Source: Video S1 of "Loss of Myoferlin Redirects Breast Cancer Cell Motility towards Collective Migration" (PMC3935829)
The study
The authors use lentiviral shRNA to deplete myoferlin, a membrane-associated protein, in the invasive human breast cancer line MDA-MB-231, and compare cell shape, migration, adhesion, mechanics and tumour formation in mice with control cells.

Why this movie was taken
It is the control for the gap-closure ("wound") assay. The cells are MDA-MB-231 carrying a non-human, non-targeting shRNA (label: "MDA-MB-231 Lentiviral Control"). They were grown for 24 h to a nearly confluent layer in the two chambers of an Ibidi insert; lifting the insert leaves a cell-free gap without scratching the layer. Single panel, transmitted light (the paper describes phase contrast), 10X objective, no fluorescent marker. Coloured arrowheads (yellow, red, white) are overlays pointing to cells; the meaning of each colour is not given. One image about every 10 min for about 24 h; the clock at top left reads h:min:s. Scale bar 20 µm.

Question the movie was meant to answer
How do control cells move after the insert is removed, in what directions and in what relation to their neighbours, and what happens to the gap over 24 h?

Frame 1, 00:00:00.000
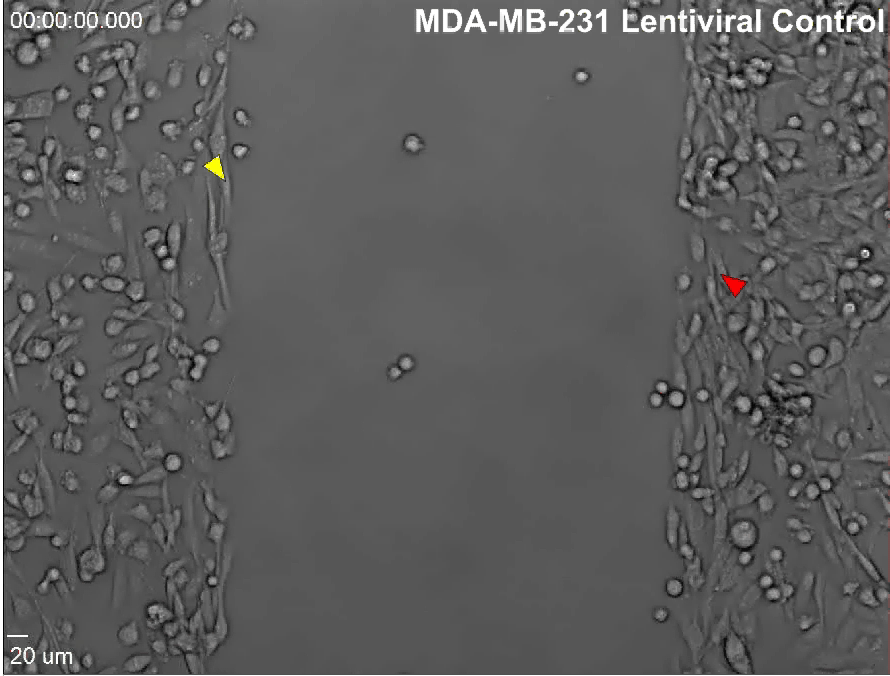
These are MDA-MB-231 cells, an invasive breast cancer line that other work describes as mesenchymal: they make little E-cadherin, so they hold on to neighbours weakly and tend to crawl as individuals. Such a cell normally advances by polymerising actin at a leading protrusion, gripping the substrate through integrin adhesions and retracting its rear with myosin. The non-targeting shRNA should leave myoferlin intact, so this gap tests the line's baseline ability to polarise and migrate. Because the insert was lifted rather than scraped, the cells gain free space with little injury.

At time zero the two populations still keep the shape of their chambers, facing each other across roughly 400–450 µm of nearly empty substrate. Many border cells, including those marked on both sides, are spindles lying parallel to the edge, probably because they spread along the insert wall. None has yet clearly turned into the gap. The layers are incomplete, especially the left one, where bare substrate separates many cells, so crowding alone may not drive them outward. Rounded cells are scattered among the spread ones, and a few sit in the gap; they could be loosely attached, dividing or dying, and one frame cannot tell which.

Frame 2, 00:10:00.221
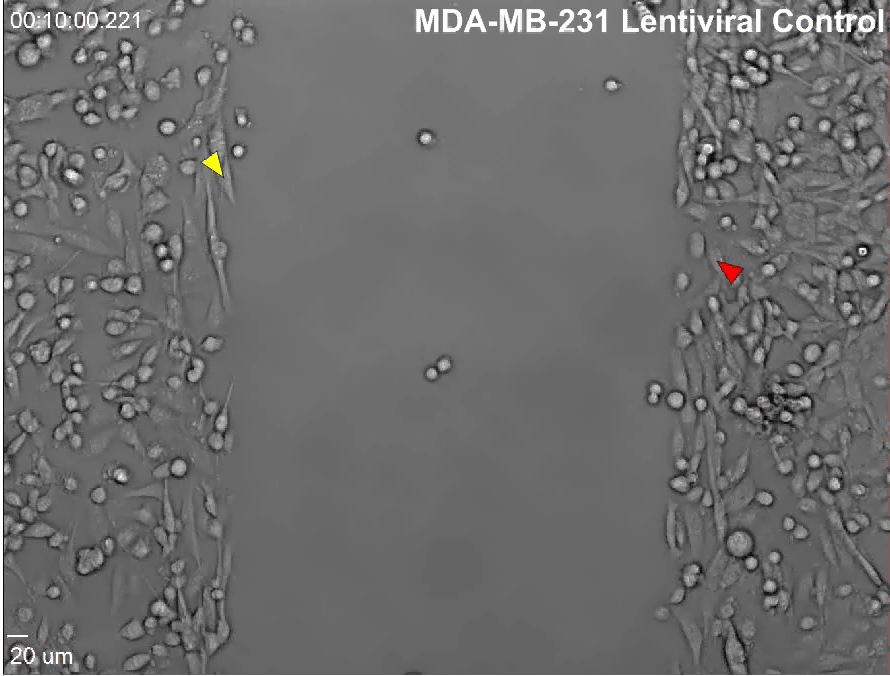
Ten minutes after the first image, neither sheet has begun a directed advance. Both borders lie almost where they were, and most edge cells are still spindles parallel to the gap, so they have not yet visibly rebuilt a protrusive front facing the free space. That reorientation needs new actin-driven protrusions and fresh integrin adhesions, and probably takes longer than this.

The spread cells are nevertheless active. Several inside the layers and along the right border have altered their outline or position, and the two marked cells appear to shift slightly along their borders rather than out of them. This fits individual, weakly coordinated crawling, though one interval is too short to establish direction.

The rounded cells in the gap behave differently: the central pair shifts about 40 µm and the others roughly 15–30 µm, all toward the right sheet, without spreading. They are probably loosely attached or floating and carried by the medium, so their movement should not count as gap closure.

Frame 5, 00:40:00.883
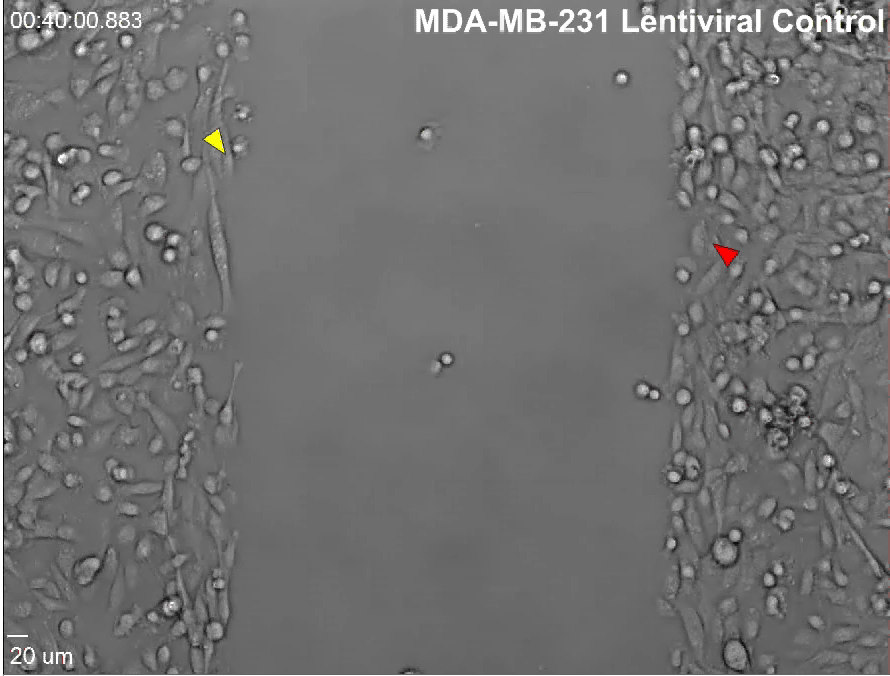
The cells are still re-establishing grip on the substrate, and the two sheets have not yet begun to advance. Both borders stay almost where they were at 10 min, and most edge cells remain aligned along them. The marked cells seem to shift roughly 15–20 µm along their borders rather than into the gap, so motility is present but not yet directed at the free space.

The clearer change is spreading. The upper rounded cell in the gap acquires a thin, flat skirt on one side by 20–30 min and keeps it, while one of the central pair becomes dimmer and flatter by 40 min. Two rounded cells just outside the left border also seem to flatten. Such spreading normally requires integrin binding and actin-driven lamellipodia, so some of these cells are probably alive and attaching, perhaps after being loosened by handling. This revises my earlier view that the gap cells were mainly drifting: at least the upper one is now anchored. Other cells, including the pair near the right border, remain round.

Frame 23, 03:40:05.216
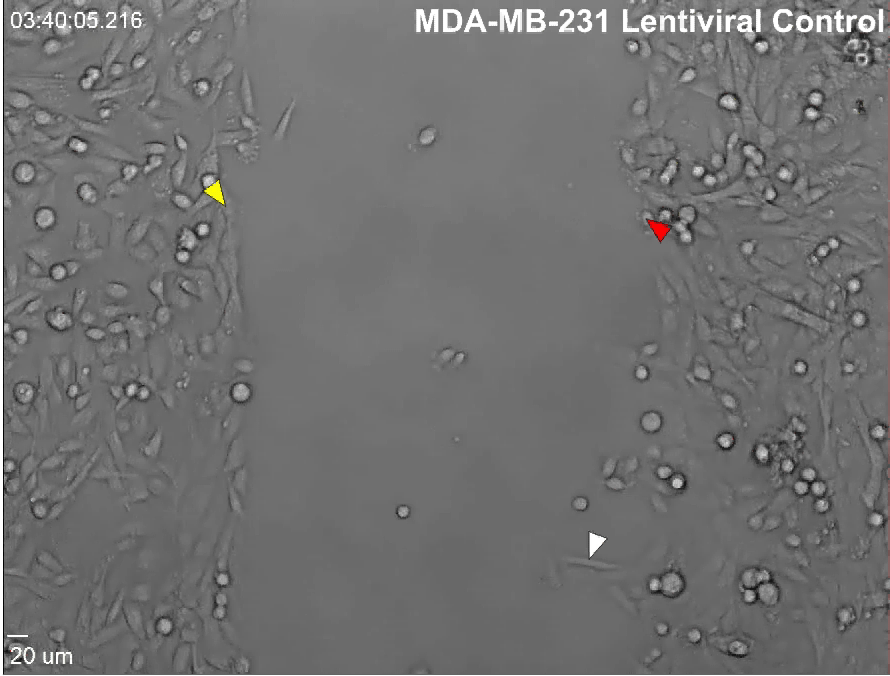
The right population has started to invade, mainly as single cells, while the left border has barely moved. By 3:40 the right edge is ragged, lying about 20–50 µm further out in places, with bare substrate opening behind its lower cells. The white-marked cell first slides along that edge from 1:10, easing outward as it goes. It turns at about 2:20 and travels some 50 µm into the gap, stretched along its path and ending about 100 µm from where it was first marked. The red-marked cell also moves outward, about 70 µm obliquely. This suggests that free space turns cells that are already motile, probably with actin protrusion and new adhesions ahead and myosin retraction behind. The gaps opening between neighbours fit the weak cohesion of this line.

On the left, the yellow-marked cell slides about 50 µm along the border, and one spindle detaches into the gap after about 2 h. Free space therefore permits outward migration but does not orient every edge cell.

The upper gap cell and central pair stay almost in place as they flatten, so they have probably attached. A round newcomer covers about 85 µm in 30 min (nearly 3 µm/min) along the gap, too fast for ordinary crawling, so it is probably drifting.

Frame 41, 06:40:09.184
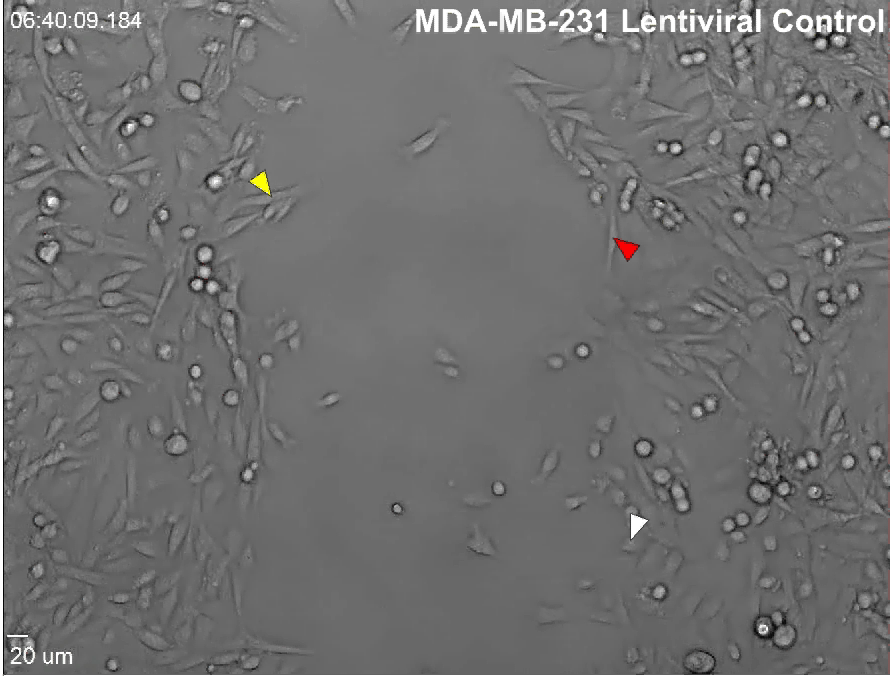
Both populations now invade, but the control cells steer individually and do not all keep their direction. The white-marked cell advances about 45 µm further into the gap until 4:40, then backs up roughly 55 µm by 5:40. It turns outward again for about 35 µm until 6:20, and finally falls back nearly 70 µm in 20 min, some 50 µm of that in the last 10. Polarity can evidently re-form at either end, probably by shifting Rac-driven protrusion there, with no strong neighbour contact to hold the original direction. If the marker still follows the same cell, the last jump is fast for crawling, so front adhesions may have let go and the body recoiled.

The yellow-marked cell, previously sliding along the border, turns outward and gains about 45 µm; the red-marked cell gains about 35 µm, drawn into a thin spindle parallel to the edge. The fastest advance, over 100 µm, comes from a file of neighbouring spindles on the upper right, so outward movement is not only solitary as I suggested. They may follow one another without firm junctions.

Cells probably divide here too. A large round cell at the right border gives way to an equal pair by 4:00, and a spread cell in the right layer rounds by 5:10, becomes a doublet by 5:40 and then two cells. The gap remains open.

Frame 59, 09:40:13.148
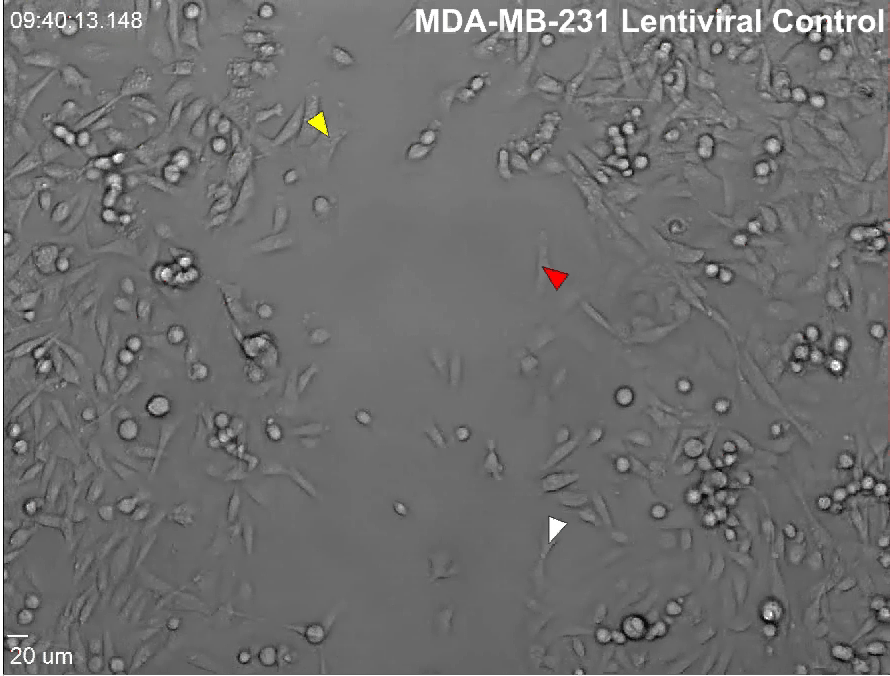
The control cells keep invading one by one, and reversing does not commit a cell to retreat. The white-marked cell repolarises outward, covers about 90 µm by 9:10 (roughly 0.6 µm/min), then pauses and lies along the edge. The marked cells on both sides also advance obliquely, about 80 µm for yellow and 75 µm for red, mostly before 8:40, then slow. These bouts fit adhesion and protrusion being rebuilt repeatedly within each cell, with free space only biasing direction.

The upper-right file, fastest before, slows and breaks up. Its leading spindles gain only about 50 µm in three hours and separate as they go, while by 9:40 several cells behind them look rounded and clustered. Its earlier surge was therefore not sustained collective migration. Below it, bare substrate opens between cells behind the front, so the population disperses rather than moving as a sheet. The gap is about 250 µm wide at mid-height.

A clump of rounded cells in the right layer persists for all three hours, too long for mitosis alone; its cells are probably poorly attached or unhealthy.

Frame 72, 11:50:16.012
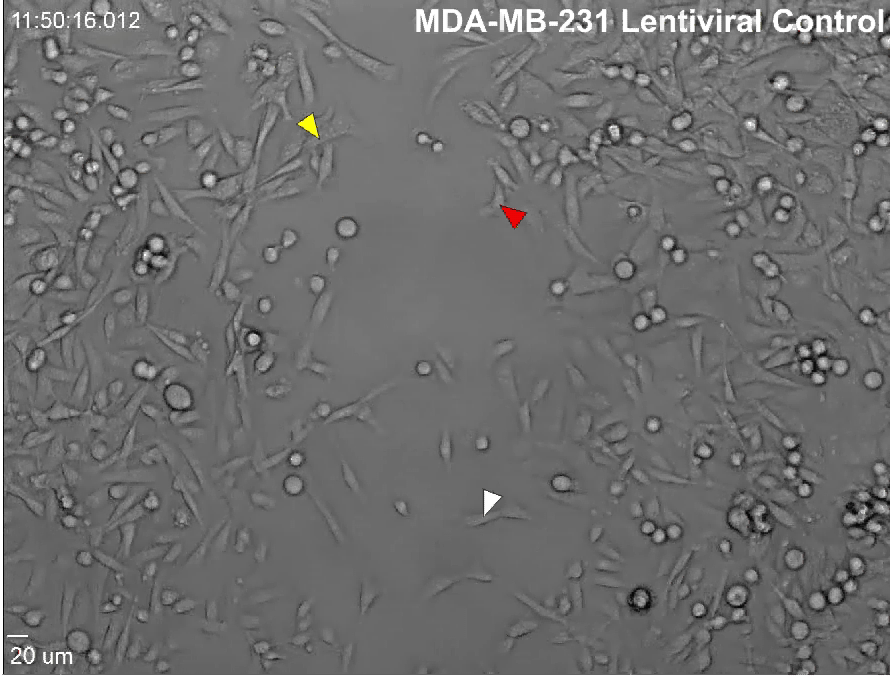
The control cells now bridge the lower gap as scattered individuals, turning before they travel. The white-marked cell swings from parallel to the edge to nearly perpendicular by 10:40, advances about 40 µm in 30 min, then slows. This fits slow rebuilding of front–rear polarity followed by a burst of protrusion, adhesion and rear retraction. The red-marked cell slides about 40 µm along the edge until 10:40, then moves outward by a similar distance. The yellow-marked cell stalls and finally pulls back about 10 µm, so advance is still intermittent.

The rounded cluster at the upper-right front re-spreads by 10:40 as elongated cells, so that rounding was a pause and not the end of its advance. From the left, spindles reach into the lower gap, while the upper half stays open.

Proliferation probably adds cells: in the upper gap, one cell is round by 11:00 and an equal pair by 11:40. Above the white-marked cell another rounds by 10:20 and is paired by 11:10, though its daughters then overlap again. Division supplies migrants, but crawling still accounts for most visible closure.

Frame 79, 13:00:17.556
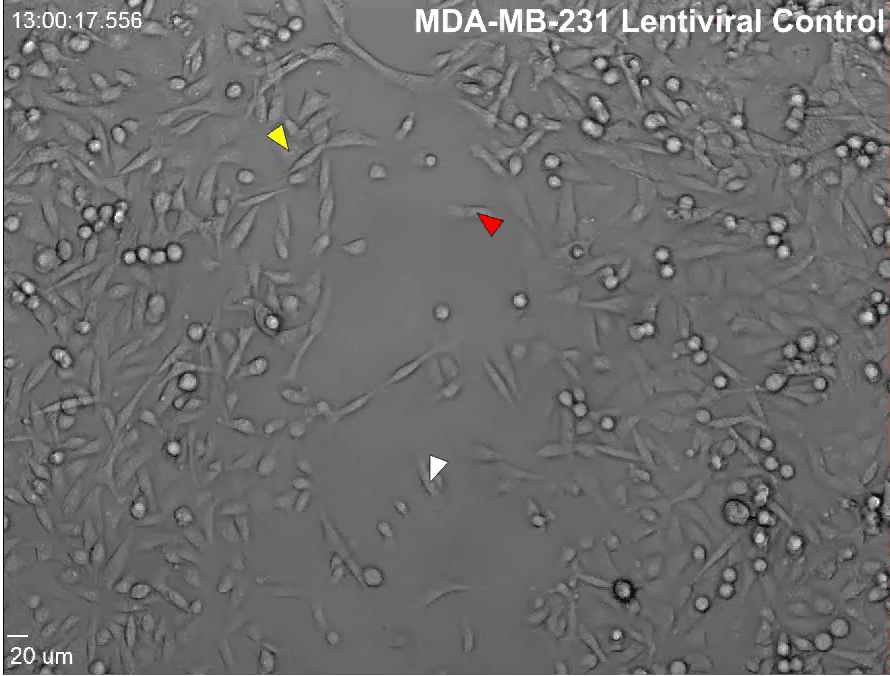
The control cells now link the two populations near the top of the gap, but by reaching across as individuals. By about 12:40 a long spindle from the left lies against cells from the right, and lower down another chain of left spindles extends to mid-gap. Between these contacts a pocket over 200 µm wide stays open.

The white-marked cell covers about 40 µm by 12:20, mostly in the first 10 min, looking compact at 12:00, then slows. The red-marked cell barely moves until it swings across the gap near 12:50. The yellow-marked cell retreats about 25–30 µm, mainly between 12:20 and 12:40, so reaching free space still does not lock polarity.

Proliferation is clearer than before. In the right layer three large round cells become pairs, one then re-spreading, and a round cell in the upper gap splits by 12:00 into daughters that elongate and separate. Mitotic rounding probably interrupts migration, and daughters then rebuild adhesions and polarity independently.

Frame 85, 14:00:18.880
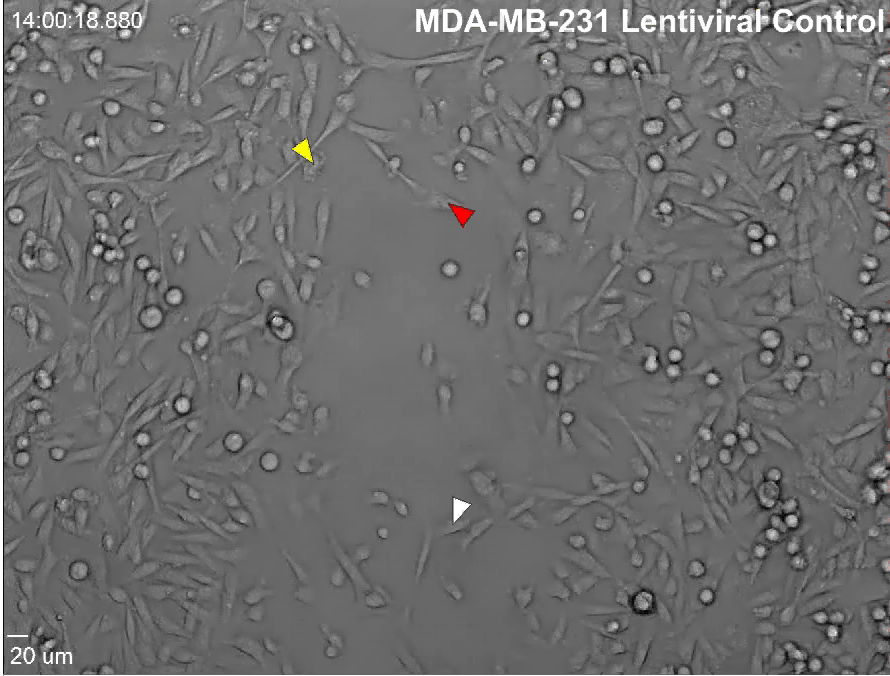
Contacts across the gap form and break because the cells hold each other weakly. The chain of left spindles that had reached mid-gap comes apart by 13:10. Its innermost cell is stranded, and the middle, roughly 200 µm wide, is left with only a few isolated cells, so my earlier "link" there was temporary. The top bridge persists, and a new one forms below it. A file of left spindles reaches down toward the red-marked cell, which moves about 30 µm across the gap, mostly before 13:30, and then slows as they meet. I cannot tell whether junctions form there.

The yellow-marked cell reverses its earlier retreat, gaining about 25 µm, mainly after 13:30. The white-marked cell hardly moves until 13:20, then travels roughly 45 µm along the gap and partly back toward its own side. It looks compact near 13:40, then elongates beside spindles arriving from the right sheet. Polarity is probably being rebuilt cell by cell, so closure proceeds unevenly, with local reopening.

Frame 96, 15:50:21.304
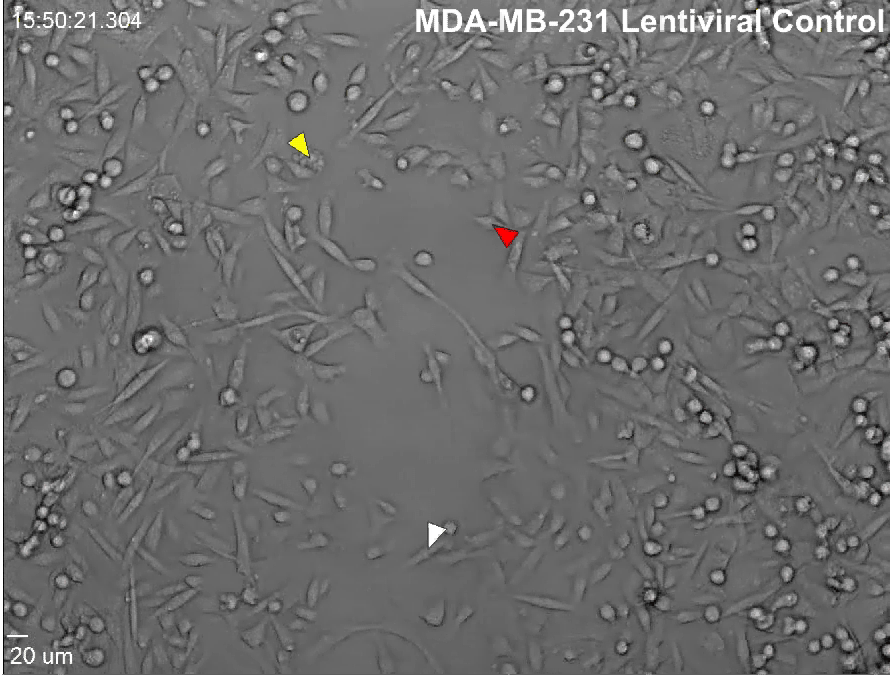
The control cells now narrow the gap mainly by stretching long, thin bodies into it. Right-edge cells draw out from about 14:40, and by 15:00 an oblique file of spindles, likely two or more cells, reaches into mid-gap; by 15:50 it approaches left spindles that have gained roughly 50 µm. Further down, a spindle trails a tail of over 100 µm at 15:00–15:10 that is gone by 15:50. Its front probably advanced before myosin and adhesion release could free the rear.

Direction still varies between cells. The white-marked cell gains about 35 µm toward the left population, mostly by 15:10, then stalls. The red-marked cell hardly moves until 15:30, then shifts about 40 µm back toward the right sheet, so its meeting with the left spindles did not hold it. The yellow-marked cell stays almost in place.

The long top bridge has given way to shorter, separate cells, so it too was temporary. Closure remains uneven, with a pocket almost 200 µm wide below the oblique file.

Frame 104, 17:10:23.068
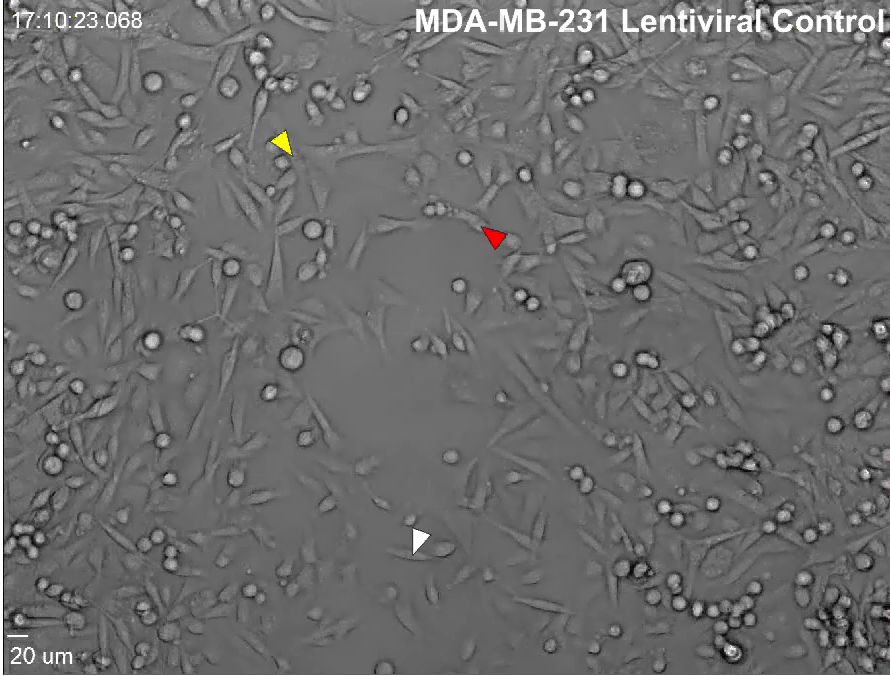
The control cells keep closing the gap through contacts that form, collapse and re-form. The oblique file does not hold: its long process is gone by about 16:20, leaving compact cells bunched at mid-gap by 16:30–16:40, some of which later separate. Its leading adhesions probably released and myosin drew the bodies in, though mitotic rounding could contribute. Below them, an isolated cell becomes rounder by 16:30 and stays so without visibly splitting.

Higher up, new links replace those lost: by 17:10 a thin spindle spans much of the top, and an arc of cells meets the red-marked cell. That cell first backs up about 15 µm, then turns outward after 16:20 and gains roughly 25–30 µm. The yellow-marked cell slowly retreats about 15 µm, while the white-marked cell makes only small, wavering progress leftward.

Cells from both sides also populate the lower gap, leaving a mid-height pocket about 150 µm wide. In the right layer, an unusually large, granular round cell persists from 16:20; it may be swollen, multinucleate or dying.

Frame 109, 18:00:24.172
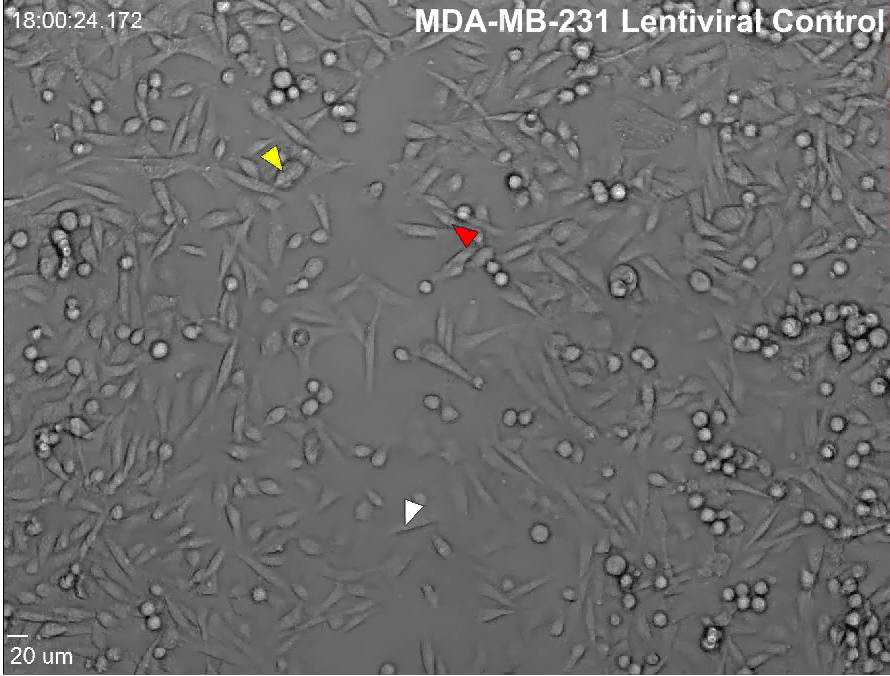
The control cells now fill the middle of the gap while losing links higher up. The arc that met the red-marked cell breaks apart by about 17:40, and by 18:00 the top spindle bridge is gone too, so both were transient contacts. At mid-height, cells from both sides enter the former pocket, cutting its clear width to roughly 100 µm. One right-side spindle is long and bent at 17:50, then shorter and wedge-shaped at 18:00, probably as its rear releases and contracts.

The red-marked cell gains about 25 µm outward, creeping until 17:40 and covering most of the distance in the last 20 min. The white-marked cell swings about 20 µm back toward the right, then reverses and moves mainly along the gap. The yellow-marked cell slips another 15–20 µm, partly backward. Below the mid-gap wedge, an oval cell becomes a doublet by 18:00, probably by division.

The large granular cell breaks up within 10 min, into about four rounded bodies at 17:20 and then two large ones and a small one. It could have been a cluster, or a giant cell dividing irregularly. By 18:00 one outline encloses two bodies, which could be overlap, engulfment or a failed separation.

